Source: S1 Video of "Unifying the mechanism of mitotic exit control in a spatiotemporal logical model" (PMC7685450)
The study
The authors build a logical model, with cell compartments, of the network that controls exit from mitosis in budding yeast (Saccharomyces cerevisiae). They test some of its predictions in living cells, including about anaphase timing in cells with and without SPO12, a gene of the Cdc14 early anaphase release (FEAR) network.

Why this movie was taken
It is an example of the single-cell time-lapse recordings used to measure anaphase length. Two spo12Δ cells are shown. Left panel: mRuby2-Tub1 (tubulin), which marks the spindle, displayed inverted so that signal is dark on a pale background. Right panel: bright field, showing cell outlines. The red and blue arrows were added by the authors to mark the time and place of spindle breakage. Cells were kept at 30°C and imaged with a 60× objective every 2 min for up to 2 h; no clock or scale bar is visible in the supplied frames. The file repeats frames (about 81 distinct of 235).

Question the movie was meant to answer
How does the spindle in each cell change over time, and how long does anaphase last when measured from it?

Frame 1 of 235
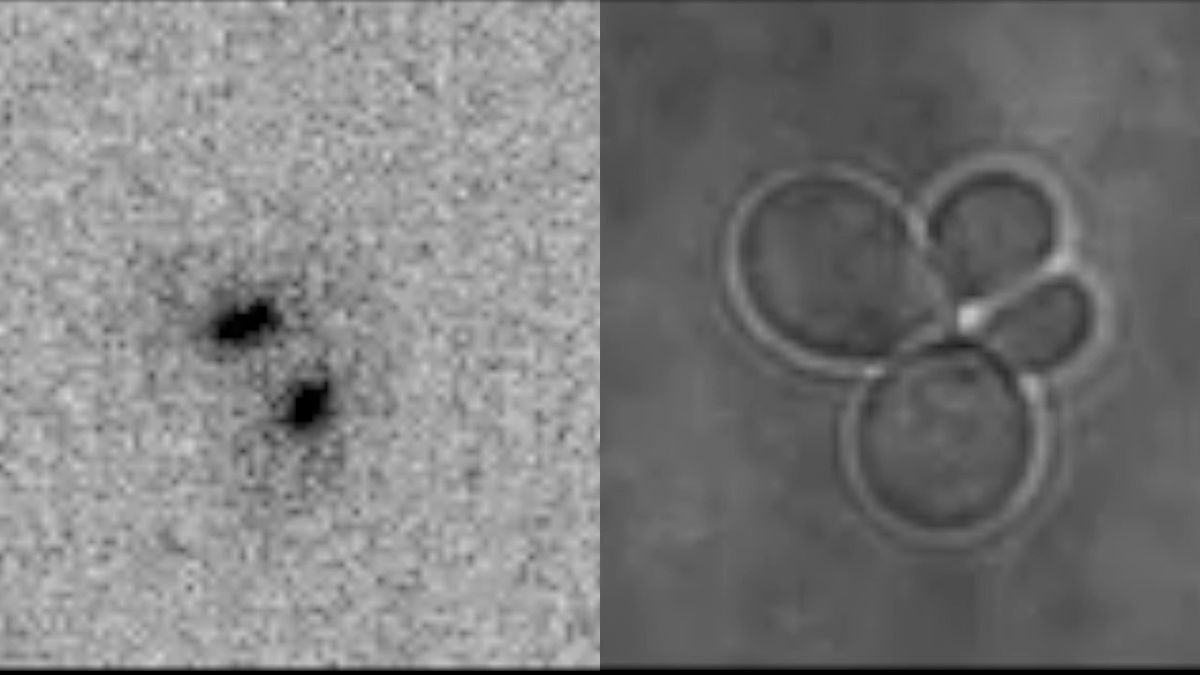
These are two budding yeast cells, each a large mother with a smaller bud, just before anaphase. Yeast divides with its nuclear envelope intact, so the spindle forms inside the nucleus, between spindle poles embedded in that envelope, and must be drawn through the bud neck to give each cell a chromosome set. At anaphase onset APC/C-Cdc20 triggers securin destruction, separase cleaves cohesin, and the spindle elongates. Separase and the FEAR network, which includes Spo12, also release an early pulse of Cdc14 phosphatase from the nucleolus. The mitotic exit network then sustains that release, Cdk activity falls and the spindle disassembles. Without SPO12 the early pulse should be weakened, so the interval from elongation to spindle breakage tests how much exit timing depends on it.

In both cells, mRuby2-Tub1 is concentrated in one short, compact bar, about a third of the mother's diameter, with only faint tubulin signal around it. The two panels are not in register (tubulin sits about a third of a mother's diameter off); aligned on the cell outlines, each bar lies in the neck-side half of its mother and points roughly toward its bud, as in other work where Kar9 and Myo2 park the preanaphase spindle at the neck (PMC4887205). That fits a metaphase or late preanaphase spindle with sister chromatids probably still joined, though chromosomes are unlabelled. The anaphase clock has apparently not started in either cell.

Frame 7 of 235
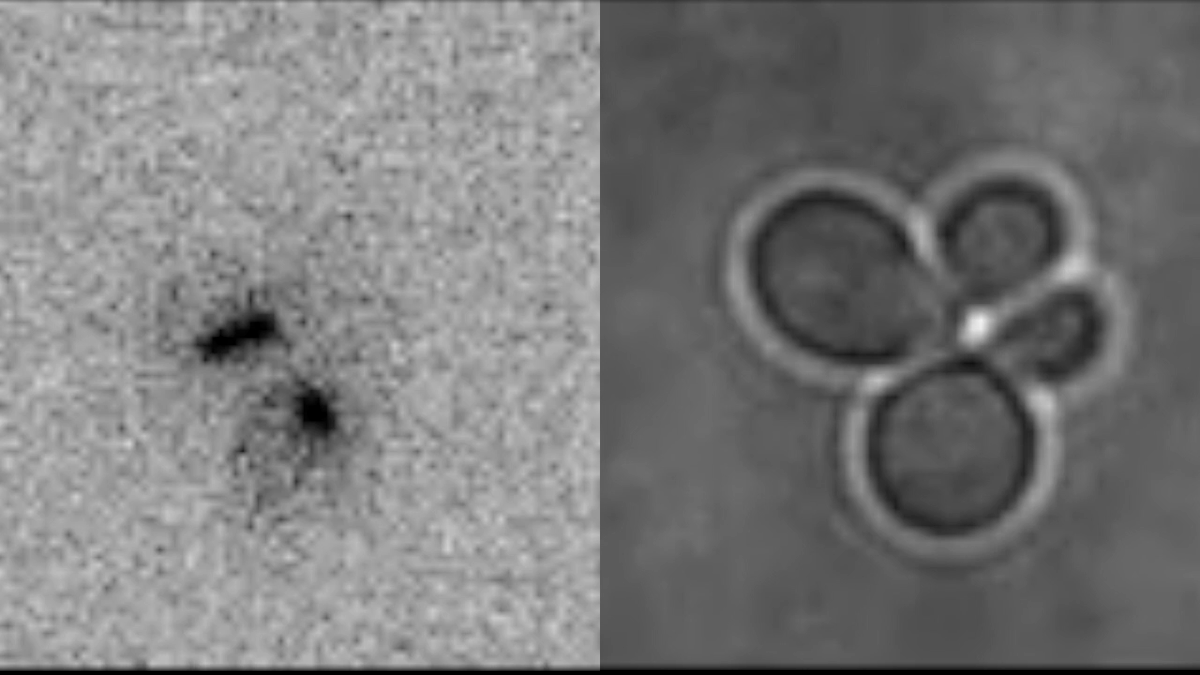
Both spindles are still inside the mothers, and neither cell shows clear anaphase elongation in what is probably only a few minutes. In the lower cell, the Tub1 bar has swung from pointing roughly toward the bud to lying across the mother-bud axis, with little change in length. A spindle this short can still turn as a unit with its nucleus. In other work, astral microtubules reaching from the poles to the cortex swivel it, using Kar9-Myo2 transport and dynein; those microtubules are not resolved here. Some of the apparent turn could be tilt through the focal plane. Alignment in this cell is therefore not yet stable.

The upper cell's spindle keeps its bud-directed axis and looks slightly longer and thinner. This could be the very start of elongation, as sliding of interpolar microtubules begins to push the poles apart, but metaphase length fluctuation or the focus shift between these images could produce so small a change. I would not start its anaphase clock yet.

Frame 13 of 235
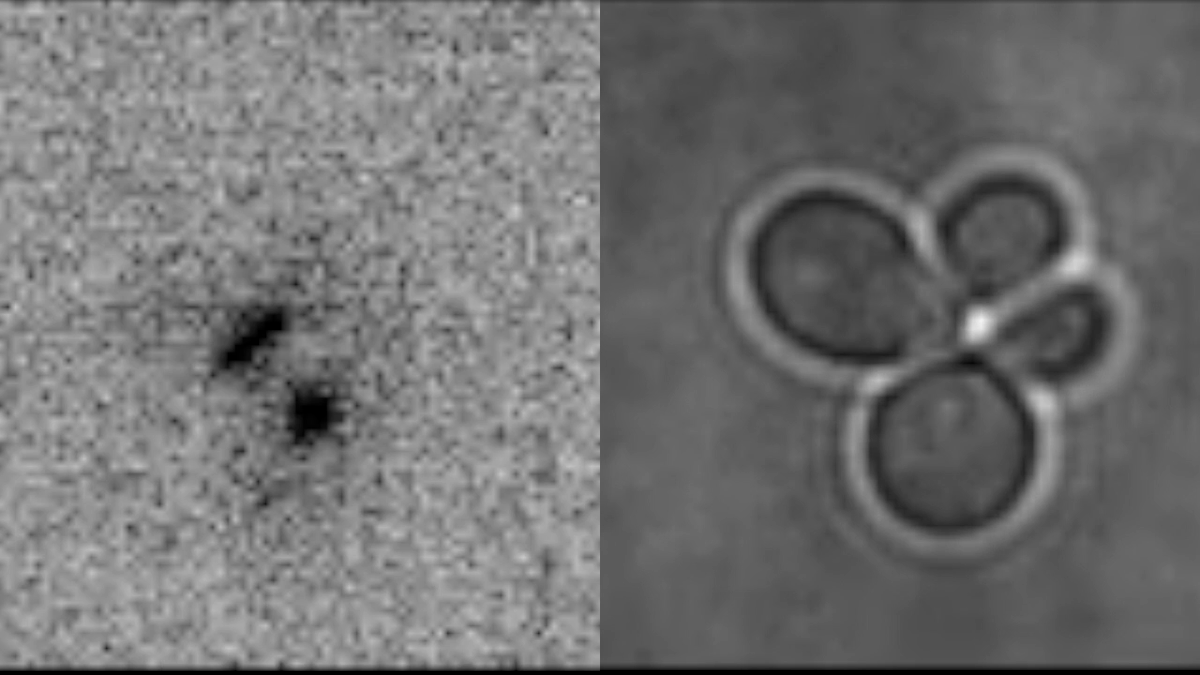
Both cells are still positioning short preanaphase spindles rather than elongating them. In the upper cell, the Tub1 bar has pivoted by roughly 20° and remains inside the mother, still pointing broadly toward the bud side. Its length is essentially unchanged, so the slight lengthening I noted earlier was probably not the start of anaphase. A rigid turn without stretching suggests uneven forces on the two poles, probably from astral microtubules engaging cortical motors, rather than sliding between microtubules within the spindle.

In the lower cell, Tub1 has gone from a short bar to a compact, nearly round spot at about the same place. The spindle has probably tipped toward the viewing axis, which shortens its projection; true shortening is possible, but there is no sign of disassembly. Its orientation therefore still looks unsettled.

These movements come before the FEAR-dependent step of interest, so neither anaphase interval should be counted yet.

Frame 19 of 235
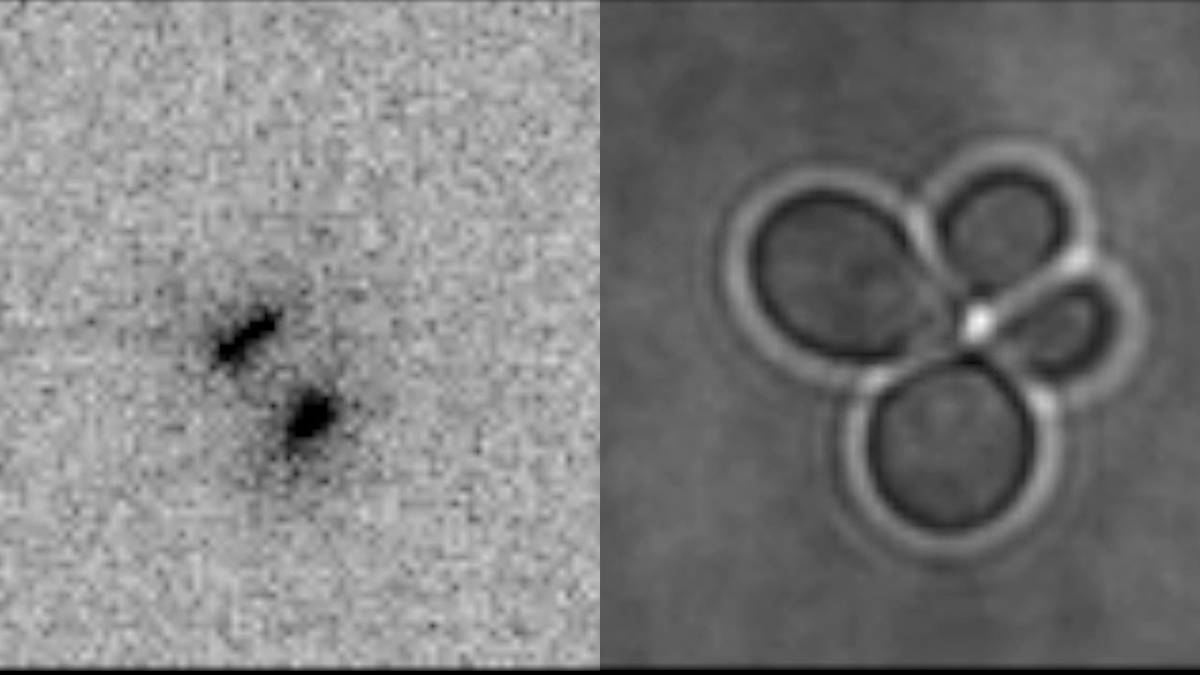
Both cells are still before anaphase, and the main change is that the lower spindle is regaining a visible axis. Its Tub1 spot has become a short oval pointing broadly toward the bud, consistent with the spindle tipping back toward the image plane. That supports the tilt reading in my last note over true shortening. The spindle is still compact and stays on the neck side of the mother, so this looks like a reorientation in place, probably driven by astral microtubules, rather than anaphase stretching.

The upper spindle has barely moved: it has swung back only about 5° and is, if anything, slightly shorter. Near-constant length fits the metaphase balance, in which motor-driven outward sliding is resisted by tension across sister chromatids that cohesin probably still joins. Over the single 2-min step since the last note, a spindle in fast anaphase would be expected to lengthen obviously, so the anaphase clock remains at zero in both cells.

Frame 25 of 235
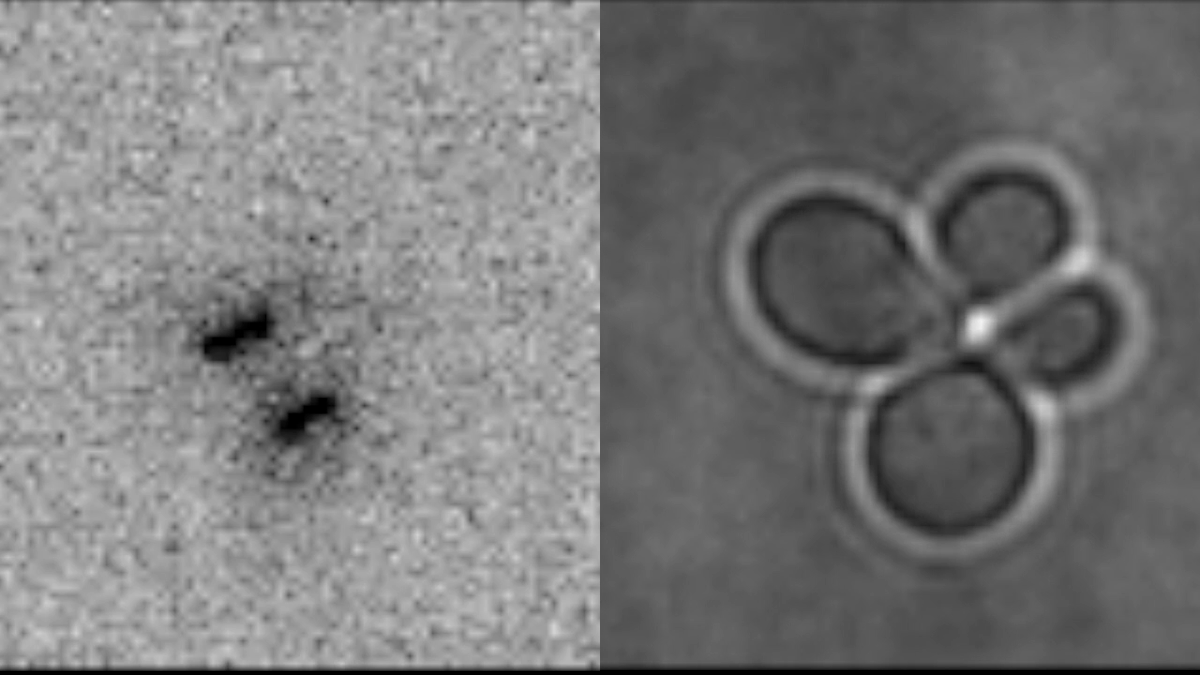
Both cells have brought their spindles back toward their mother-bud axes, and neither has begun clear anaphase elongation. In the lower mother, the Tub1 oval has resolved into a slim bar whose axis now points close to the small bud. The bar is about a quarter longer than the blurred one first seen, but little longer than the oval just before it. The spindle has probably tipped back into the image plane, although some real lengthening cannot be excluded.

The upper spindle has turned back by another 10° at constant length, so most of its earlier swing is undone and it again points roughly along its bud axis. Such back-and-forth turning suggests competing pulls on the two poles, probably from astral microtubules, rather than steady progress toward alignment. Its ends look a little denser than its middle, as expected if short kinetochore microtubules are concentrated near each pole, but this is barely resolved.

Neither spindle crosses a bud neck. Both probably remain in metaphase, with the anaphase clock still unstarted. The lower cell is also still enlarging its bud, the smaller of the two.

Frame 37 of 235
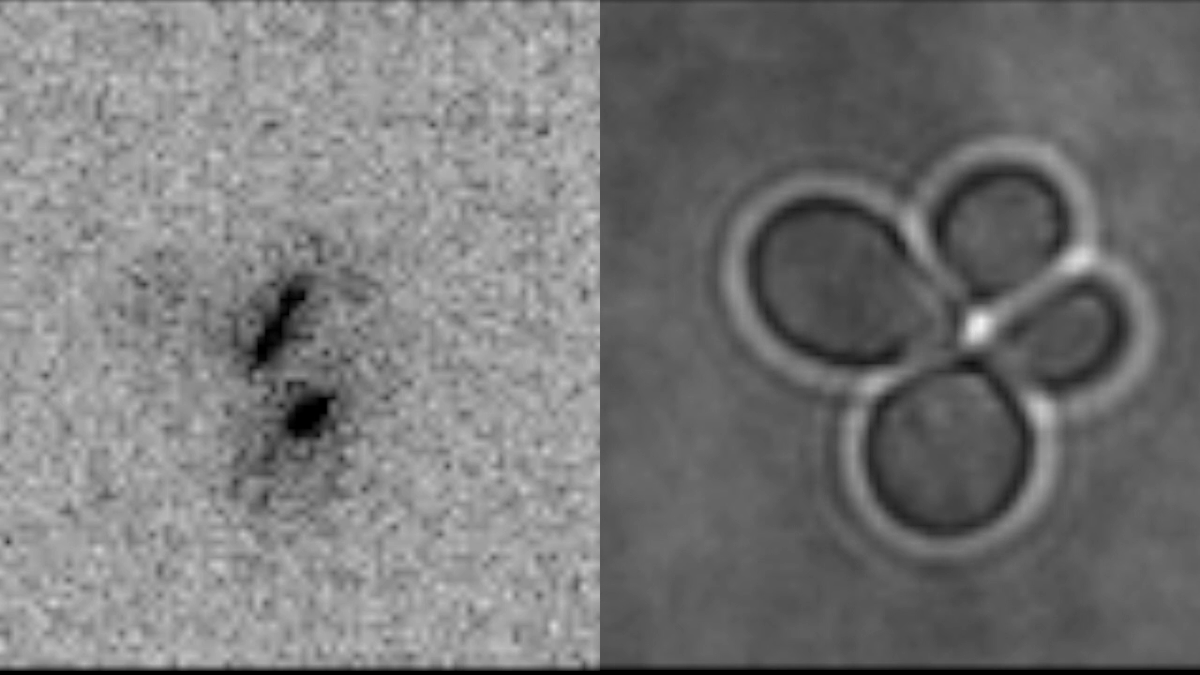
The upper cell has moved its whole spindle up to the bud neck, while the lower spindle has lost its clear axis again. The upper spindle held its place over the first of two 2-min steps, then shifted by about a third of its length and swung roughly 45° in the second. Movement this fast as a unit points to pulling on one pole, probably by dynein or Kar9-guided astral microtubules, which brings the nucleus to the neck before division. Its Tub1 bar is also thinner and about 30% longer, gained over both steps and now beyond any length it had before. That could be the start of elongation, but levelling into the focal plane would look similar, so I would only flag it as a possible start.

The lower spindle has shortened to a dense oval, probably by tipping again, so its earlier alignment was temporary. Faint tubulin wisps beside it may be astral microtubules. Allowing for the offset between the two panels, the upper bar lies against its neck but neither spindle clearly spans one. Both buds have grown visibly since the first image while the mothers have not.

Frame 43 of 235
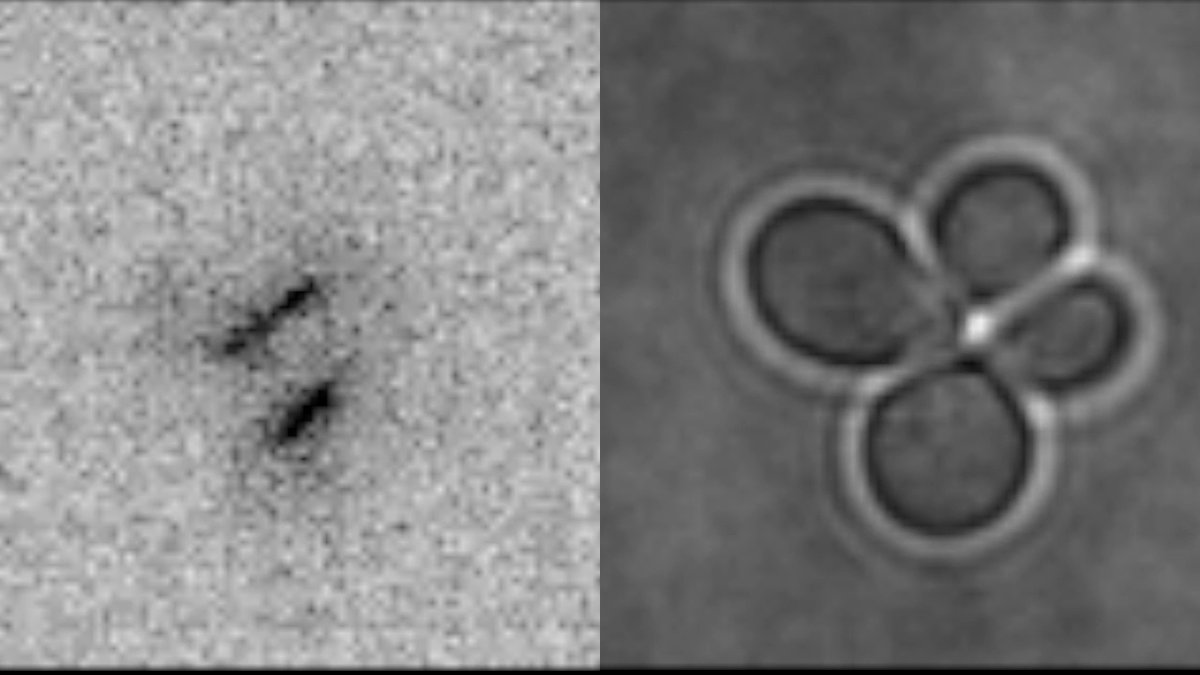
The upper cell has most likely begun anaphase, while the lower cell is again turning its spindle along its bud axis. The upper Tub1 bar has gained another 15-20% in one 2-min step, so it is now about half longer than its earlier metaphase length, and it has thinned, especially near its middle. Tilt alone would not easily produce this, so the gain I flagged last time was probably the start. Cohesin has probably been cleaved, letting kinesin-5 motors slide interpolar microtubules apart while kinetochore microtubules shorten toward the poles. The bud-facing pole moved little and the far pole retreated deeper into the mother as the spindle swung about 25°, so the leading end may be held by astral microtubules. Allowing for the panel offset, that end already lies at or just past the neck.

The lower spindle has opened from an oval into a bar, with only modest gain over its earlier length. Levelling into focus explains this as well as early elongation does, so I would start the clock only for the upper cell, at this image or one step before it.

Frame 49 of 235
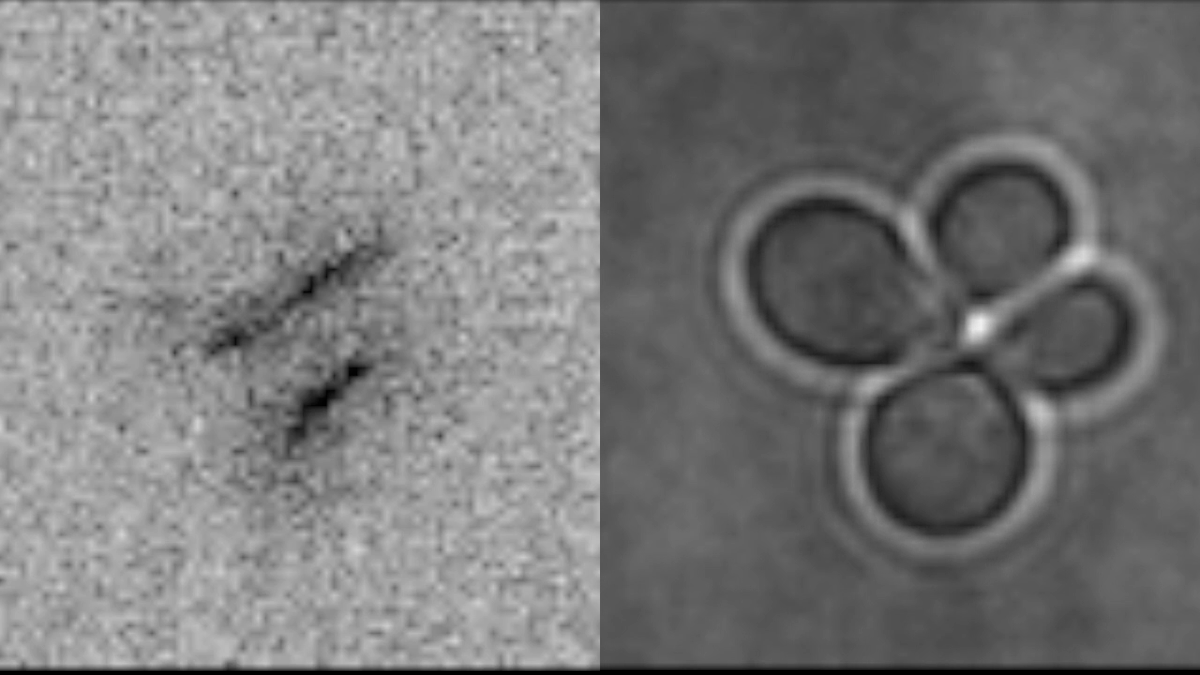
The upper cell is now in rapid anaphase and has pushed its spindle well through the neck. In a single 2-min step its Tub1 bar has grown by more than half, confirming the start I called last time. Nearly all the gain is at the leading end, now well inside the bud, while the far pole moved little. Interpolar sliding probably supplies the elongation, with cortical dynein pulling the leading pole. Tub1 has become fainter and more drawn out, as expected when kinetochore microtubules shorten and fewer microtubules span a longer spindle. In other work, delivering a pole to the bud takes it out of the Kin4 zone and into the Lte1 zone, which favours Tem1 and the mitotic exit network (PMC4887205), unseen here.

The lower spindle has lengthened by roughly 25-40%, thinned and carried its leading end into or just through the neck. That makes early anaphase likelier than tilt, so I would start its clock within this interval, about one step after the upper cell's. Both spindles remain continuous, so neither clock stops.

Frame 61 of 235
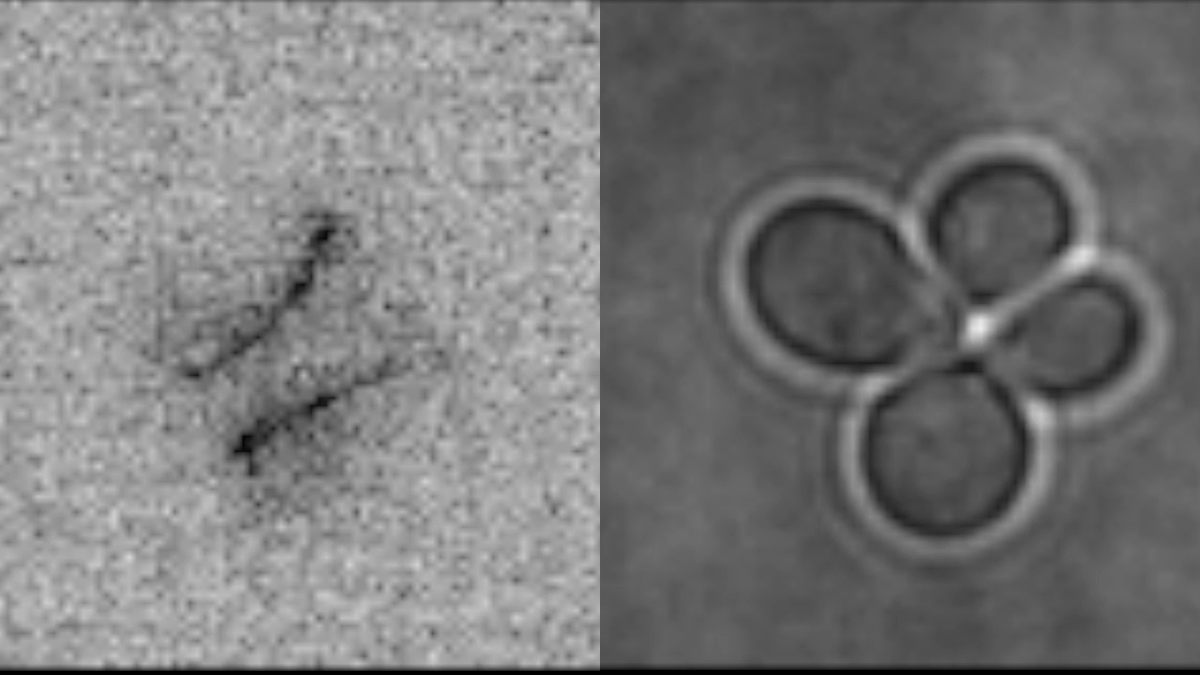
The lower cell is now in rapid anaphase and has driven its spindle through the neck, while the upper cell's has almost stopped lengthening. Over probably two 2-min steps, the lower Tub1 bar grows to nearly twice its length, with its leading end in the bud and the other deep in the mother. That confirms the start I called last time. Its mother-side end stays dense, with a short spur that may be an astral microtubule. The bud half is faint, probably because it has fewer microtubules or lies out of focus.

The upper spindle gains perhaps 15% in the first step, then bends into a shallow curve with no further gain between its ends. This fits slower late anaphase: the poles are probably nearing the cortex, so continued sliding or sideways astral pulling bows the thin midzone. Bending is not breakage, and both spindles remain traceable from end to end. Neither cell shows the disassembly expected as Cdc14 opposes Cdk at mitotic exit, so both clocks keep running.

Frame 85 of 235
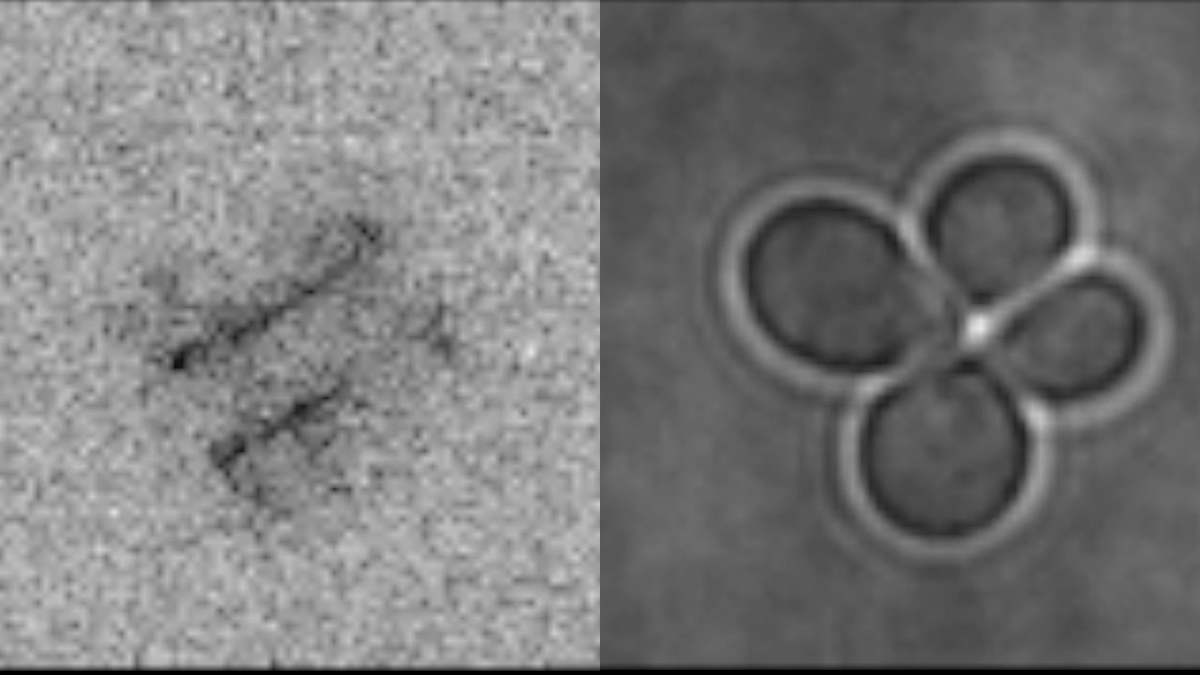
Both cells are in slow late anaphase, keeping long spindles across the neck while mitotic exit remains incomplete. Over four 2-min steps, the upper spindle straightens, which widens the distance between its ends by roughly 15-20%. That only restores the length it had just before it bowed, so most of the gain is unbending and net elongation has been small, as expected of the slow phase. The bow was temporary, probably from sideways astral pulling. Its bud end now hooks, suggesting an astral microtubule deflected along the cortex.

The lower cell extends a faint Tub1 line from its mother-side pole, making an L with the spindle. This supports my reading of the earlier spur as an astral microtubule, now longer or better in focus. Tub1 also marks a separate patch in the bud, probably the other pole. The gap between them is not convincing breakage: the bud half faded earlier in this interval and then returned, as a thin midzone leaving focus would. With held images as 2-min steps, anaphase has lasted roughly 14 min above and 12 min below; I would stop neither clock yet.

